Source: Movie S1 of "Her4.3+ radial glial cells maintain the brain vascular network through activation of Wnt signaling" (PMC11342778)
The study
The authors make her4.3 transgenic zebrafish to label radial glial cells and express nitroreductase (NTR) in them. NTR converts the prodrug metronidazole (MTZ) to kill the cells expressing it. They then examine the brain vasculature and test Notch and Wnt signalling.

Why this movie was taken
To follow vessels, glia and blood cells live in Tg(her4.3:mCherryNTR; kdrl:GFP; gata1a:DsRed) larvae. Green: kdrl+ endothelial cells (vessels). Red: both her4.3+ radial glia and gata1a+ blood cells, so colour alone does not separate them. Left panel: control (DMSO); right: MTZ. White arrows in the MTZ panel mark vessels where blood cells are to be watched. Confocal time-lapse of the head, labelled 80 to 87 hpf; methods give z-stacks every 10 min. Each panel has its own clock from 0 min; the last frame reads 420 min (control) and 673 min (MTZ), so the MTZ clock disagrees with the label. Scale bar probably 100 µm, as in the companion movie.

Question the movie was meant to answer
How do brain and head vessels, her4.3+ cells and blood cells behave over time with MTZ compared with control?

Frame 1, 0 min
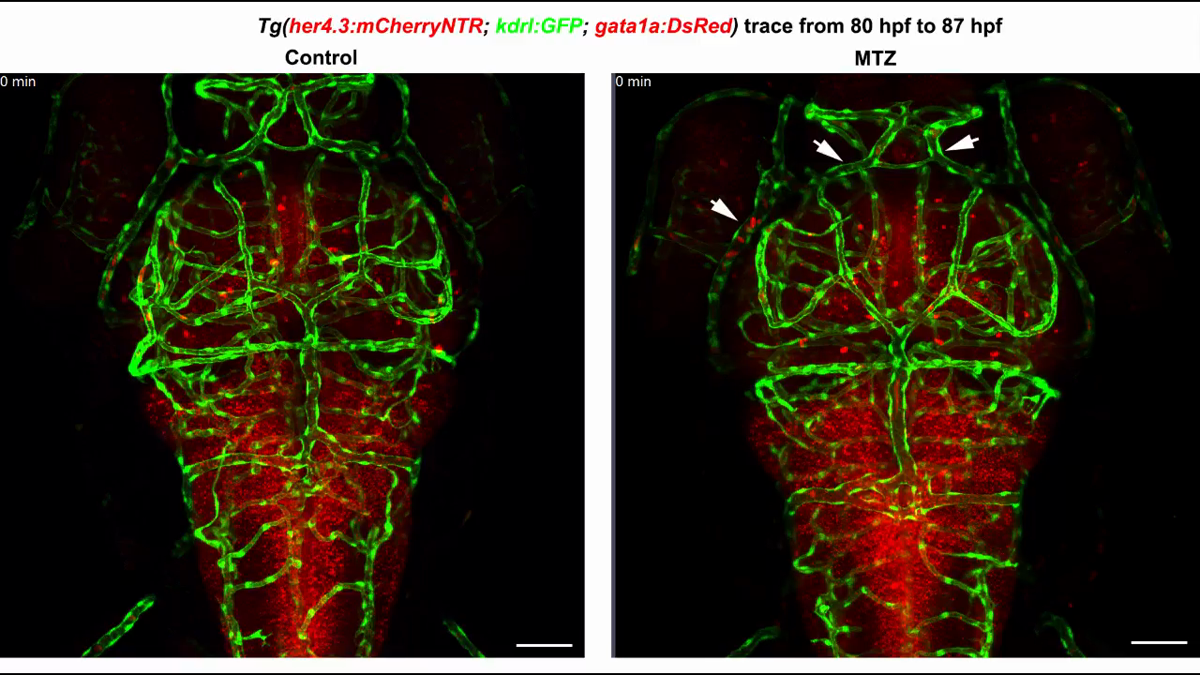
Radial glia, the neural progenitors and scaffold cells of the larval brain, share this tissue with a young vascular network. Their cell bodies mostly lie along the ventricles and their processes reach toward the brain surface, so they can contact and signal to endothelial cells. In other work, neural WNT7 promotes brain angiogenesis and barrier formation [PMC12514574], and Notch helps restrain sprouting. Around the spinal cord, ablating radial glia causes extra venous sprouting [PMC5123865], so either loss or overgrowth could follow here when NTR-expressing glia convert MTZ into a toxic product.

At the start, both larvae have a connected kdrl+ network. Veins drain the midbrain toward the dorsal midline, large transverse vessels cross near the midbrain–hindbrain boundary, and finer vessels run through the hindbrain. Paired endothelial walls around dark centres show that many larger vessels, including the midline vein in the MTZ larva, have open lumens.

The dense, finely speckled hindbrain signal and the tectal midline band are most likely her4.3+ glia, about as bright in the MTZ larva as in the control, so no ablation is visible yet. Compact bright bodies within vessels, including near one arrow, are probably gata1a+ blood cells. Those scattered in the tectum, about twice as many with MTZ, could be blood cells or rounded, dying glia. One frame cannot show flow, and small differences in branching may simply reflect two different fish.

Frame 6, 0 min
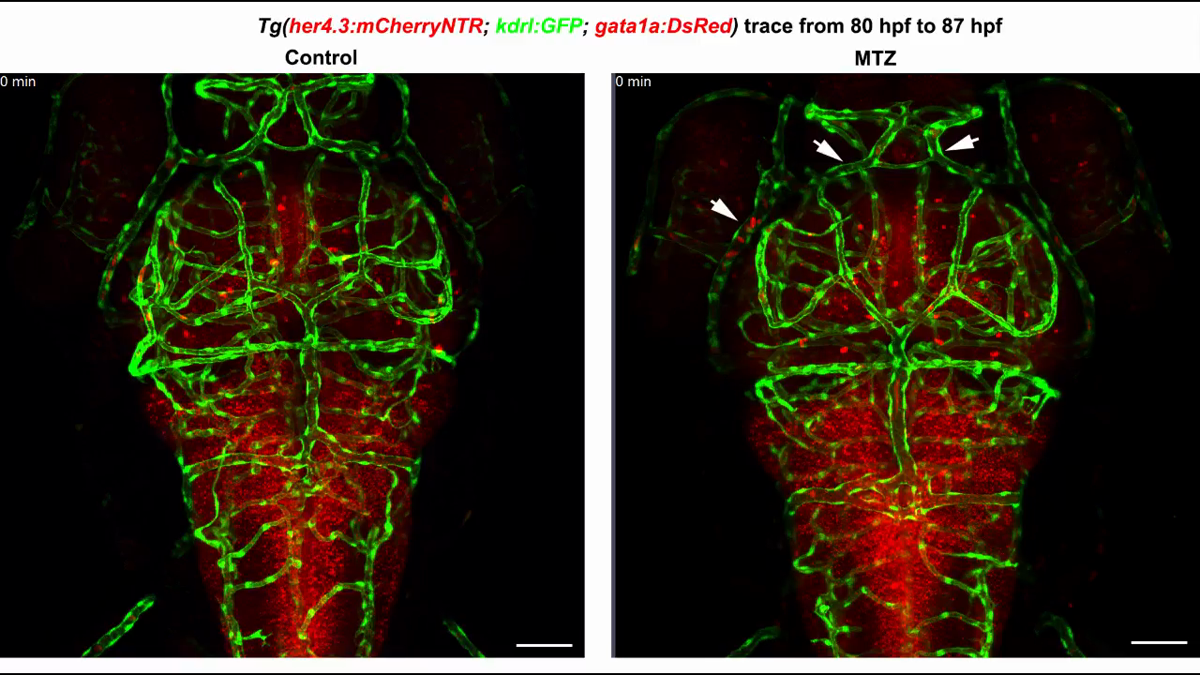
Neither larva has moved on biologically: both clocks still read 0 min, and every vessel, glial patch and blood cell is where it was, so this is the same time point held on screen. The unmoving blood cells are therefore not evidence that circulation has stopped.

The held view does clarify one thing. In the MTZ larva, the arrowed vessel between eye and midbrain contains several separate, compact bodies between its kdrl+ walls. These are most likely gata1a+ blood cells, because that vessel lies outside the her4.3+ neural tissue. Fast-flowing cells usually smear or go undetected in a slowly scanned stack, so such crisp outlines may mean slow or lodged cells. The control has similar bodies in its matching vessel, so they cannot yet be attributed to glial loss. With stacks 10 min apart, a cell that stays put across later time points would suggest stalling, while changing positions would suggest continued flow.

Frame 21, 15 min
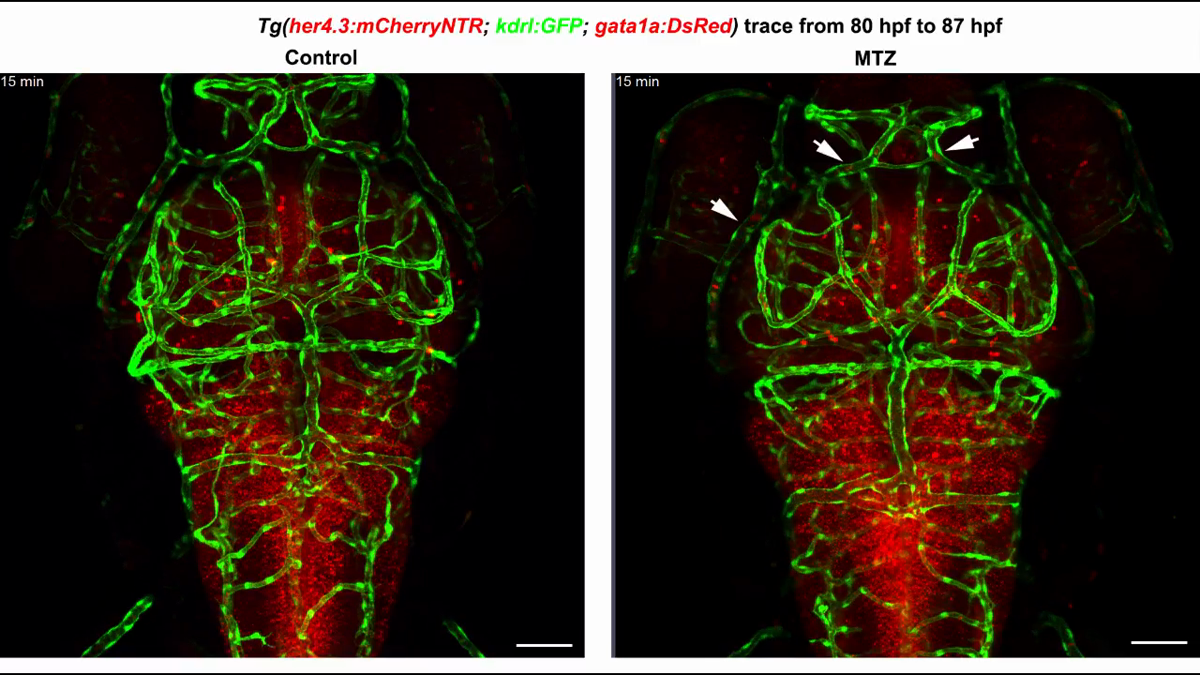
Blood cells are still moving through head vessels in both larvae, so circulation has not stopped under MTZ. Beside the eye, the cluster in the arrowed MTZ vessel has thinned and shifted, and a body now lies near the arrow on the opposite side. Control cells along the lateral midbrain vessels are also rearranged. Cells can be replaced many times between stacks, so these changes show turnover but not speed or direction. The vessel I flagged for possibly lodged cells now argues against a lasting blockage there.

Other bodies hold almost the same place, including several near the tectal midline and just behind the tectum with MTZ. These are probably rounded glia, debris inside phagocytes or trapped blood cells; the control also keeps some near its midline, so they need not reflect ablation.

The kdrl+ network keeps its branches and open lumens, and hindbrain glial signal persists, so no vessel loss or further ablation is visible yet. The displayed interval is 15 min, not the 10 min I assumed.

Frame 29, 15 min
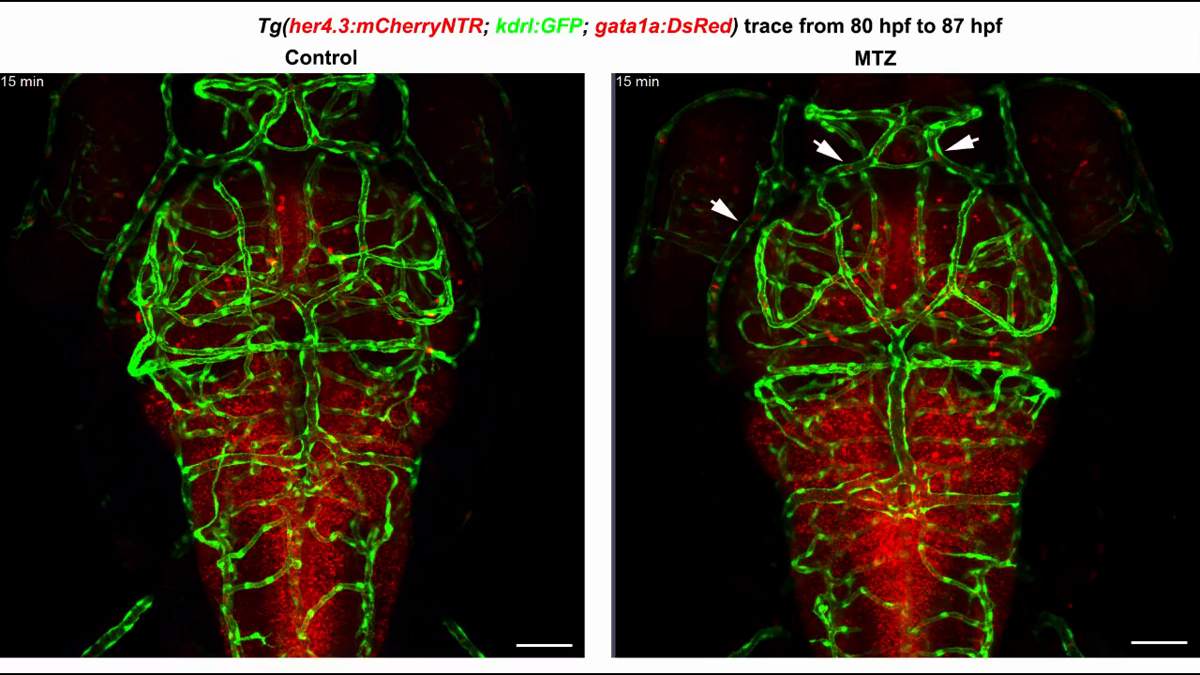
Neither larva has advanced: both clocks still read 15 min, and the vessels, glia and blood cells hold the same positions, so this is one time point kept on screen. The stillness says nothing about blood flow or glial survival.

The held view does call for some caution about my last note. Blood cells that changed position between two stacks show that some cells moved, but not that perfusion is normal, because cells drifting or rocking in a poorly perfused vessel could look the same.

The hindbrain of the MTZ larva still carries strong, speckled signal, most likely her4.3+ glia, concentrated along the midline. mCherry is a stable protein and can outlast a cell's healthy function, so this signal shows that labelled material remains, not that those glia are unharmed. Loss or clumping of the speckle at later times would be better evidence of ablation.

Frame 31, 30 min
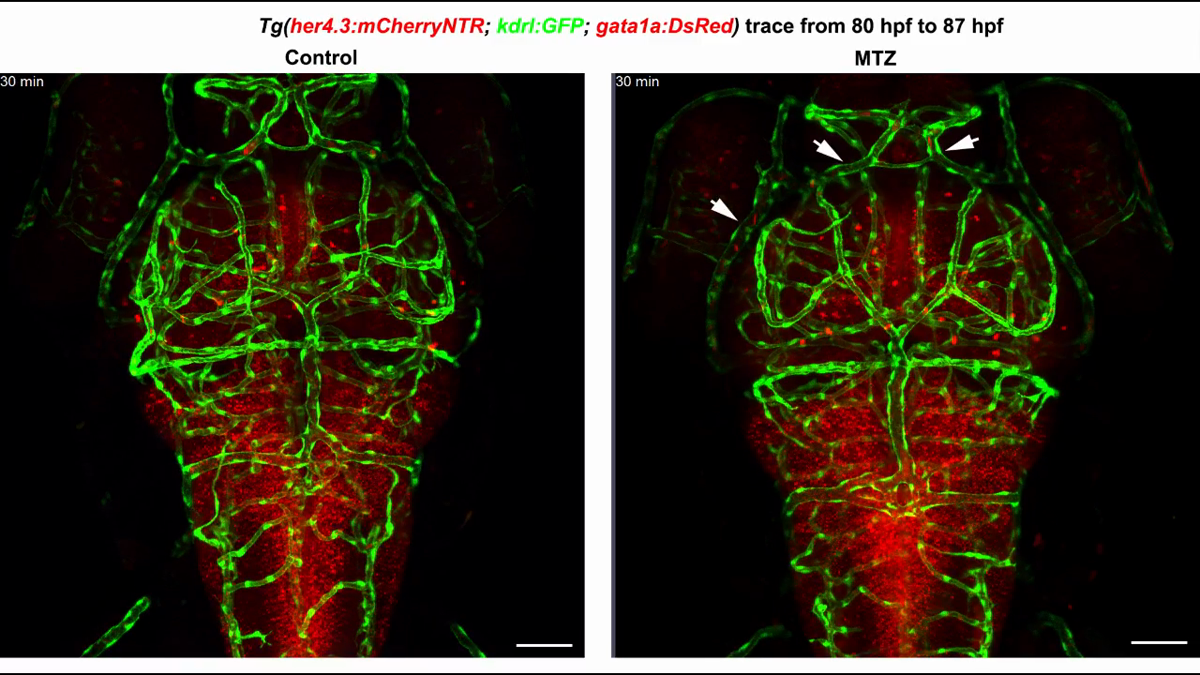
Blood cells keep being exchanged in the head vessels of both larvae. With MTZ, a longer, brighter body now fills part of the arrowed vessel in front of the tectum on one side. An elongated body also appears in an eye vessel, and another near where the midbrain veins join. The control gains similar bodies in its matching vessels ahead of the midbrain, so their appearance alone does not point to glial loss. The longer body near the arrow could be a few cells bunching briefly or smeared by motion during the scan.

Several bodies just behind the MTZ tectum, by contrast, have now barely moved across two successive intervals. Some overlap thin vessels, so lodged or poorly perfused blood cells remain possible, as do dying glia or phagocytes carrying debris. The shared label cannot separate these.

The endothelial network keeps its branches and open midline vein, and the hindbrain glial speckle persists. Any vascular response to glial injury is not yet visible over these 30 min.

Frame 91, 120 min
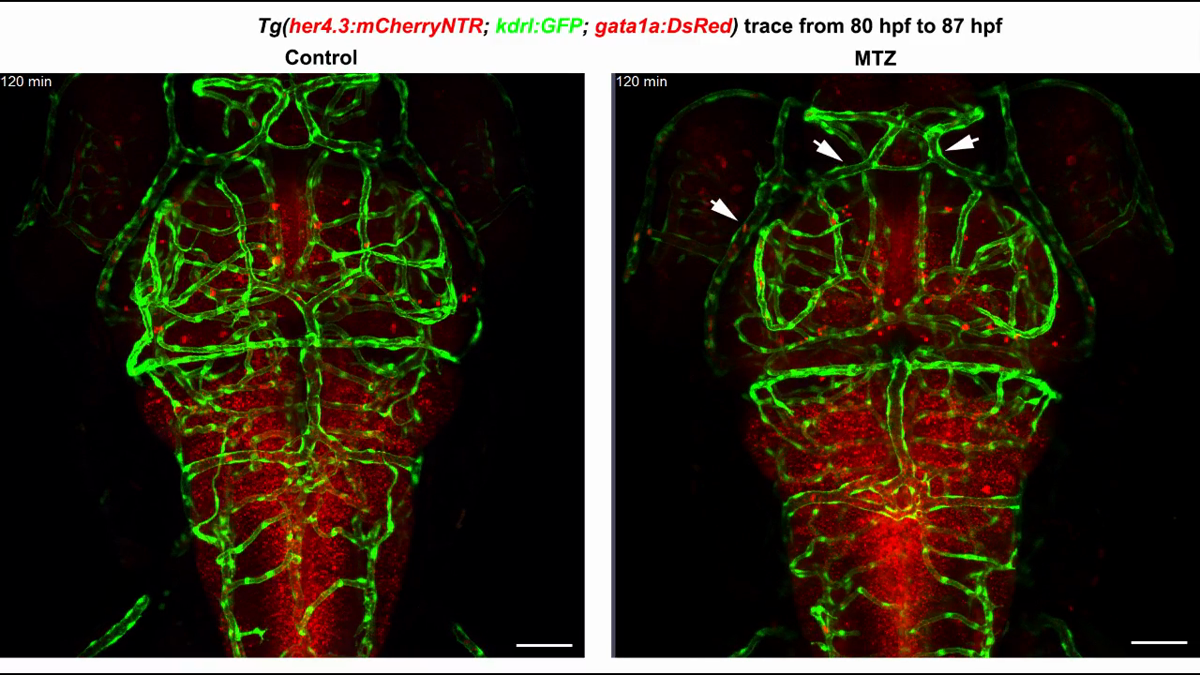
The MTZ larva begins to lose brain vessels from view, while the control keeps its network. The junction where the midbrain veins meet the midline vein holds through 90 min, its arms are interrupted at 105, and by 120 it and part of the vein in one tectal half are missing. Visible tectal kdrl+ vessel area is down by about a tenth. Two causes fit. The dorsal surface may be moving out of the imaged stack: the lost stretches are superficial, their open lumens keep full width up to an end that fades, and thinner vessels lying beneath remain. Or the endothelium may be regressing, since vessels outside the brain do not dim. Developmental pruning in the zebrafish midbrain works mainly by endothelial cells migrating out of a segment [PMC3419171]; I do not see narrowing or cells moving away, though rapid collapse is not excluded. I lean toward depth.

The long body in the arrowed vessel has gone, arguing against a lasting plug. Bodies in and behind the MTZ tectum had already shifted or changed shape by 75–90 min, so my suspicion that they were lodged weakens; mobile phagocytes carrying glial debris would fit. Larger bodies now appear amid the hindbrain glial speckle, possibly dying glia or such phagocytes, but the speckle itself is as bright as before.

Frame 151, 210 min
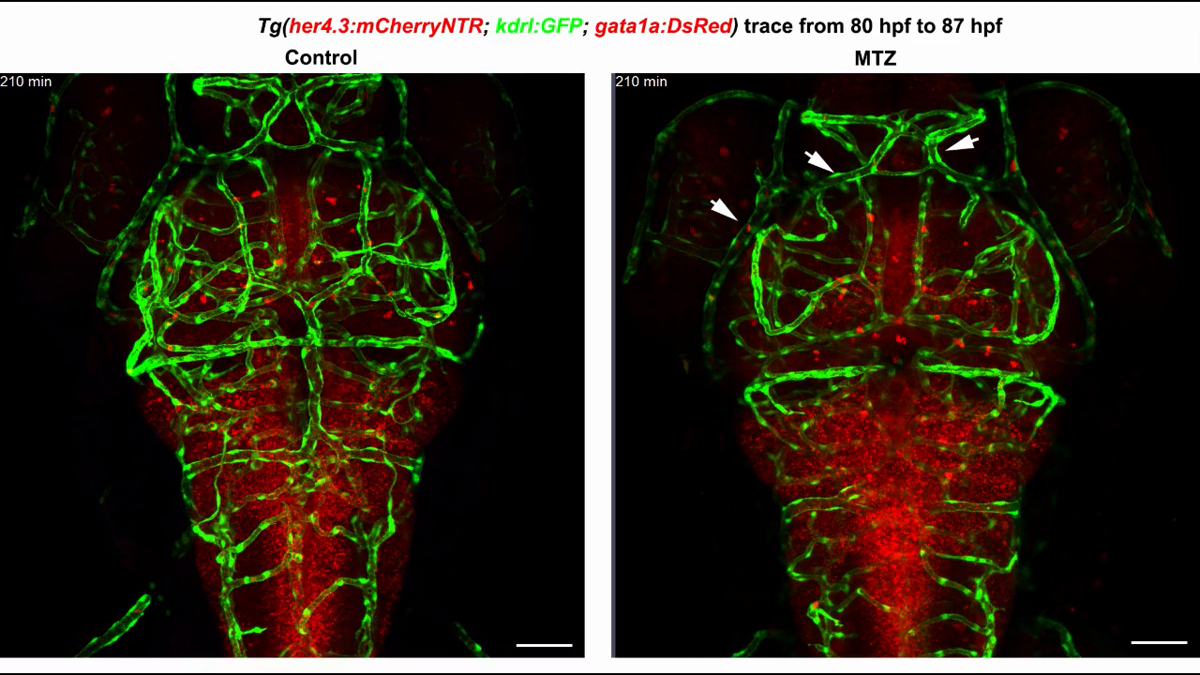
The MTZ larva keeps losing dorsal brain vessels in an orderly way, outward from the brain's crest. The hindbrain midline vein fades at its front end first, is nearly gone by 165 min, and its rear plexus follows by 210. The superficial tectal veins shorten step by step from their free ends to blunt stumps, and the large transverse vessel opens a gap at the midline between 165 and 210 min. Visible kdrl+ area has now fallen by more than a quarter in the tectum and more than a third in the hindbrain; the control loses almost none.

Shortening from a free end could be endothelial retraction, but the lumens keep their width to the tip, deeper vessels persist, and the brain's outline broadens by a few percent, as when a section passes deeper through a dome. So drift probably contributes, while regression is not excluded; swelling after glial death is a further guess.

Blood cells still pass through the arrowed vessels: bodies beside both forward arrows at 180 min are gone by 195. In the vessel beside the opposite eye, however, one body stays nearly fixed from 135 to 210 min, so a local lodged cell is plausible, though successive cells or an adherent one could look alike. Hindbrain glial signal has dropped only a few percent, no more than in the control, so the vessels vanish before any measurable glial loss.

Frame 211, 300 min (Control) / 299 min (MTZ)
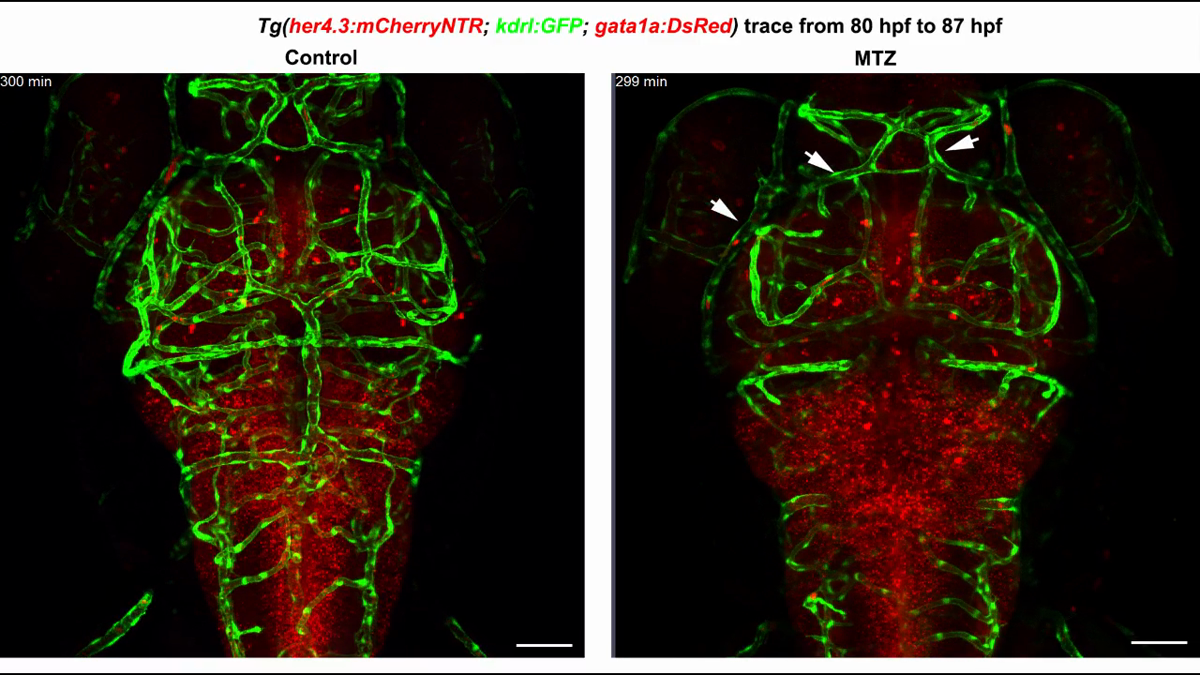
Radial glia in the MTZ hindbrain now show the first change that could reflect injury. Their midline signal falls by about a quarter between 210 and 299 min, mostly after 240, and its even core breaks into coarser, separated specks, while signal at the sides barely falls. The control midline loses only a few percent over the same time and stays continuous, so bleaching cannot explain it. Fragmenting glia, or phagocytes taking up mCherry-filled debris, would look like this. But the section may still be moving deeper, so the darker centre could partly be ventricle coming into view; glial death is likely but not shown.

The MTZ vessels keep disappearing over the same period: medial hindbrain branches vanish, the front tectal loops are cut to short stubs, and the midline gap in the transverse vessel more than doubles. Only about half the starting tectal kdrl+ area and a third of the hindbrain's remain. The wide, blunt ends suit tissue leaving the stack, yet vessel loss beside failing glia is also what loss of glial support would give. The control network holds.

The body beside the opposite eye shifts forward by 240 min and later changes brightness and place, so my suggestion of a lodged cell there weakens. A body also appears behind the lateral arrow, so blood cells still move.

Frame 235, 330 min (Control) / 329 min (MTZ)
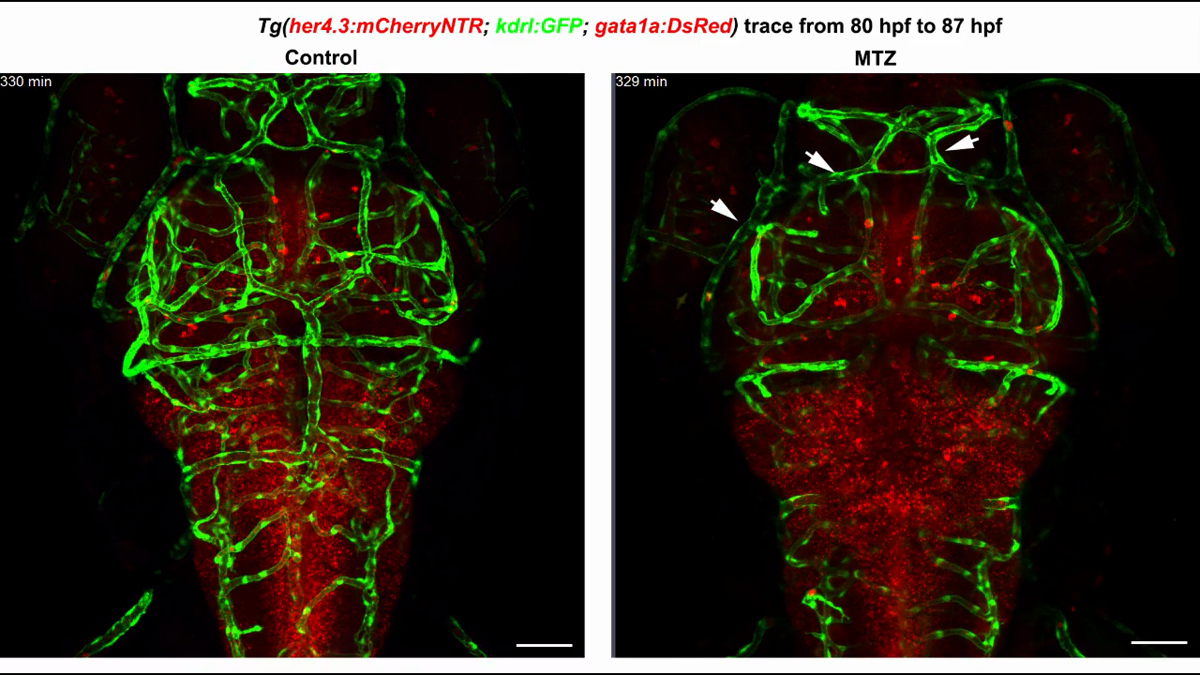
Radial glial signal keeps falling in the MTZ hindbrain while the vessels around it hold. Over this half hour the front midline loses about 15% of its signal and the sides only a few percent; the control is unchanged. The transverse vessels, tectal stubs and lateral hindbrain loops nearly keep their ends and widths, and the vessels outside the brain do not dim. A deeper section should have shortened the vessels too, so real loss of labelled glia gains weight here, although the widening front midline could still be ventricle. The pause in vessel loss shows these stretches are not steadily retracting now. The control network also holds.

Blood cells remain mobile in at least part of the circulation. The body behind the lateral arrow is gone and another lies farther back along the same vessel, possibly the same cell. By contrast, bodies in a medial tectal vessel, beside the opposite eye and in a rear hindbrain vessel stay nearly fixed across three time points. Local stalling or adhesion is plausible there, but a control body also barely moves.

Several larger bodies in the hindbrain dim or disappear, as does one in the midline gap behind the tectum by 329 min. Migrating phagocytes, cleared debris or changing depth could explain this.

